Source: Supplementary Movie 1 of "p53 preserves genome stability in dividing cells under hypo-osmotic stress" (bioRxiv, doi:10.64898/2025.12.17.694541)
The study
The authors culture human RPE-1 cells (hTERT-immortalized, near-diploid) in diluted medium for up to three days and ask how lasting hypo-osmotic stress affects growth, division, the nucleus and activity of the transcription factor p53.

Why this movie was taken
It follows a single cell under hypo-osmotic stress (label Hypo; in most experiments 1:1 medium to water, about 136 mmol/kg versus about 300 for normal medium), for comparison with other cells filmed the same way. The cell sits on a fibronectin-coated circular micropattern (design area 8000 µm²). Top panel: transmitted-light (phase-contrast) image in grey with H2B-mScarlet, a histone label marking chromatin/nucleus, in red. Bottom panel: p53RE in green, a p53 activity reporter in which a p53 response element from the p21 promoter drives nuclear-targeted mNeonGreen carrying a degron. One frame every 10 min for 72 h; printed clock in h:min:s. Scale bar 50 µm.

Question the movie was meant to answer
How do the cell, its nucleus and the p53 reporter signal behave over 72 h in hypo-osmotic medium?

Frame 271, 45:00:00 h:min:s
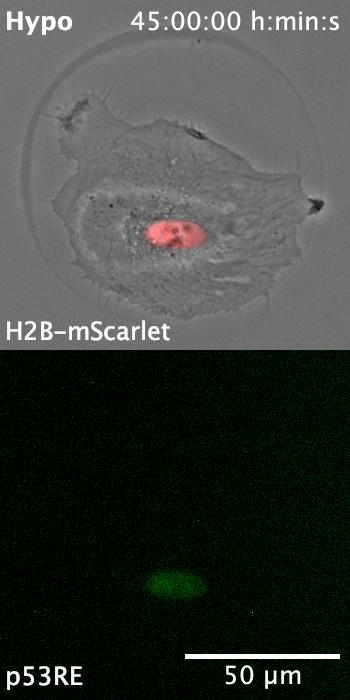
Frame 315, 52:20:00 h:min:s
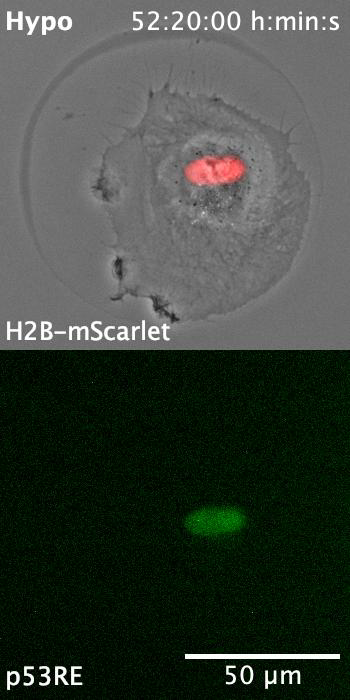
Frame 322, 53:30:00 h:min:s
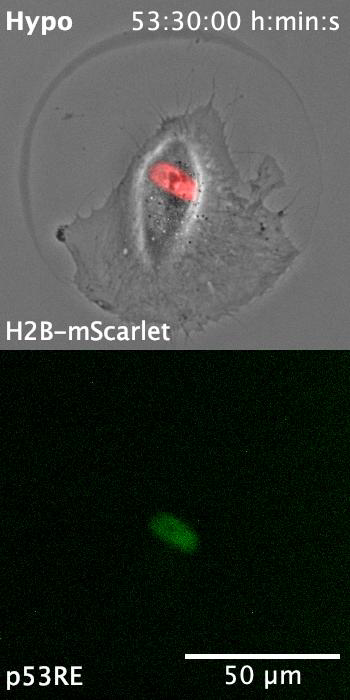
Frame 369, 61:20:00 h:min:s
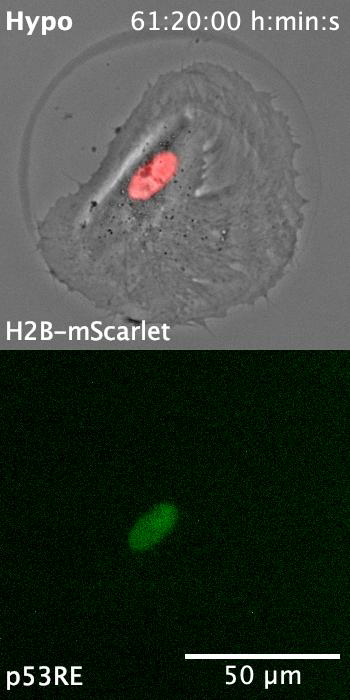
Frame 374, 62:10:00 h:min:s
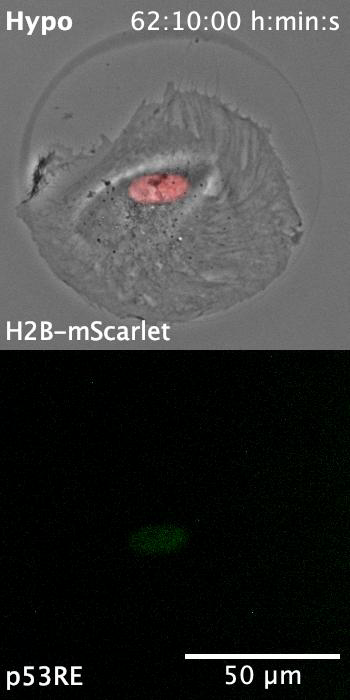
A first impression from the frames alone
Late rotation repeatedly takes the same handedness: nucleus and then cell turn clockwise as displayed. Seen: the nuclear axis turns about half a revolution clockwise as displayed between about 45:00 and 52:20. It turns the same way from 61:20 to 72:00, by about one and a half turns, and after 65:50 the vacated sector of the island also moves clockwise (upper right, lower right, lower left, upper left). The main exception is the swing back near 54:50. At coarse sampling the early shuttling phase shows no consistent sense. Known: cells on circular adhesive islands can develop chiral actin flow or swirl. Inference: as the cell spreads toward the full disc, an intrinsic cytoskeletal handedness may become visible. The notes describe the turning but do not treat the shared sense of the two episodes as a possible chirality. Two episodes in one cell could agree by chance.

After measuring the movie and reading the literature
Late clockwise spin is real, not fixed handedness
A single cell on a round sticky patch really does turn about two full turns clockwise late in the movie, but an undivided cell in a companion movie turns more than two turns one way and then more than two turns back, so a fixed built-in direction is not supported, although a weak bias cannot be ruled out.

The cell in this movie does not divide for three days. It shuttles across a round fibronectin island, then spreads over most of it and turns. The first reader saw two late turns in the same sense and suggested intrinsic handedness. The tests that would settle this cannot be run here: many single cells, a known image orientation, and actin imaging with perturbation. Cause and mechanism are therefore untested.

The turning is real, in this one cell. Two trackers, nuclear long axis and nucleolar texture, agree step by step (r = 0.97). From 45 h to the end the nucleus turns about 1.9 revolutions clockwise as displayed: +172 degrees to 52:20, a 93-degree swing back near 54:30, and roughly 1.5 turns after 61:20. The uncovered sector of the island also moves clockwise, though not in step. A clockwise half-turn at 27-31 h precedes the claimed window.

Fixed handedness fails against the companions. In Movie 3, also hypo-osmotic, one undivided cell turns about 800 degrees counterclockwise between 10 and 27 h, 956 clockwise between 31 and 40 h, then about 540 counterclockwise and 350 clockwise. A neighbour in the same field turns 996 degrees clockwise between 5 and 25 h, so image orientation cannot explain the difference. Of seven pairs, two go clockwise, four counterclockwise and one both ways, three of them tracked only in fragments. An isotonic pair circles counterclockwise and a CB-6644 pair clockwise, so circling is not confined to hypo-osmotic medium; no undivided isotonic cell was available.

Some measurements go against my reading. Two of three single cells with long runs are mainly clockwise, and runs of 300 degrees or more number four clockwise against two or three counterclockwise. The front precedes the nucleus before 45 h but follows it afterwards, so late front-led turning is not shown and some swirl inside the cell is possible. The sign-flip test (p = 0.41) has little power. A weak bias therefore survives.

The best explanation is persistent turning whose sense lasts hours and is not fixed (about 80%). That the front steers it is inferred.

The text searches found no mention of rotation. Supplementary Figure 6A shows this cell at four times only. Figure 5, on dividing cells, was read by caption only. The nearest opened paper, PMC12387757, reports always-clockwise nuclear rotation in non-migrating Caco-2 cells; PMC6432717 reports counterclockwise swirling in fibroblasts. What is left as new is small: an RPE-1 example that reverses.

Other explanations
(1) Fixed cytoskeletal chirality revealed by spreading. For: the late clockwise net. Against: reversals in 1 of 1 undivided comparison cell, opposite turning of 2 neighbours, and long runs on half-filled islands. About 3%. (2) Weak clockwise bias over random reversals. For: clockwise runs 4 against 2-3 in single cells. Against: pairs lean the other way (2 against 4). About 12%; untestable with these numbers. (3) Nuclear rotation inside the cell by an actomyosin swirl, as in Caco-2. For: late nuclear turning is not in step with the sector and sometimes leads it. Against: the edge also goes round. About 10% as the main late cause; partial slip is quite possible. (4) Hypo-specific effect: Iso and Iso+CB pairs also circle, but no undivided Iso cell over 72 h was available, so this is only a partial control; about 5%. (5) Tracking, frame or drift artefact in the main movie: under 1%. The explanations can overlap, so these do not sum to 100%.

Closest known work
Nearest, PMC12387757 (opened by passages): single Caco-2 cells, nucleus and cytoplasm rotate clockwise seen from above, none counterclockwise; migratory cells were excluded. Same: nuclear rotation in isolated cells. Differs: fixed sense in non-migrating cells; here migrating RPE-1 cells, with reversal seen in one. Its discussion also cites MDCK cells in 3D rotating either way with a bias.
PMC6432717 (opened by passages): fibroblasts on 1800 um2 islands, actin and nucleus swirl counterclockwise; low-dose latrunculin A gives clockwise swirling in keratinocytes. Same: circular fibronectin island, nucleus follows the cytoskeleton. Differs: RPE-1 on 8000 um2, both senses.
PMC10942803 (opened by passages): C2C12 chirality on rings and organelle bias on T patterns; not single-cell turning.
PMC9943890 and PMC4686989 (not opened; listings): collective rotation.
Left as new: only the RPE-1 example with multi-turn reversals over 72 h. The few searches found no RPE-1 report, which is weak evidence.

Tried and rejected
Orbit of the nuclear centroid about the island centre: rejected, because late in the movie the nucleus is near the centre and the angle is ill-defined. Nucleus-front lag as evidence of which leads: +60 min early, -50 min late, noisy mask, not trusted. Movie 3 pairs: broken by merged nuclei, so only their signs are used and with caution. CB total of about 3,370 deg comes from the pair axis with gaps; only 18-26 h was checked by eye. Single cells before division in Movies 4-7 swing both ways. Movies 1 and 2 were not opened (five-movie limit).

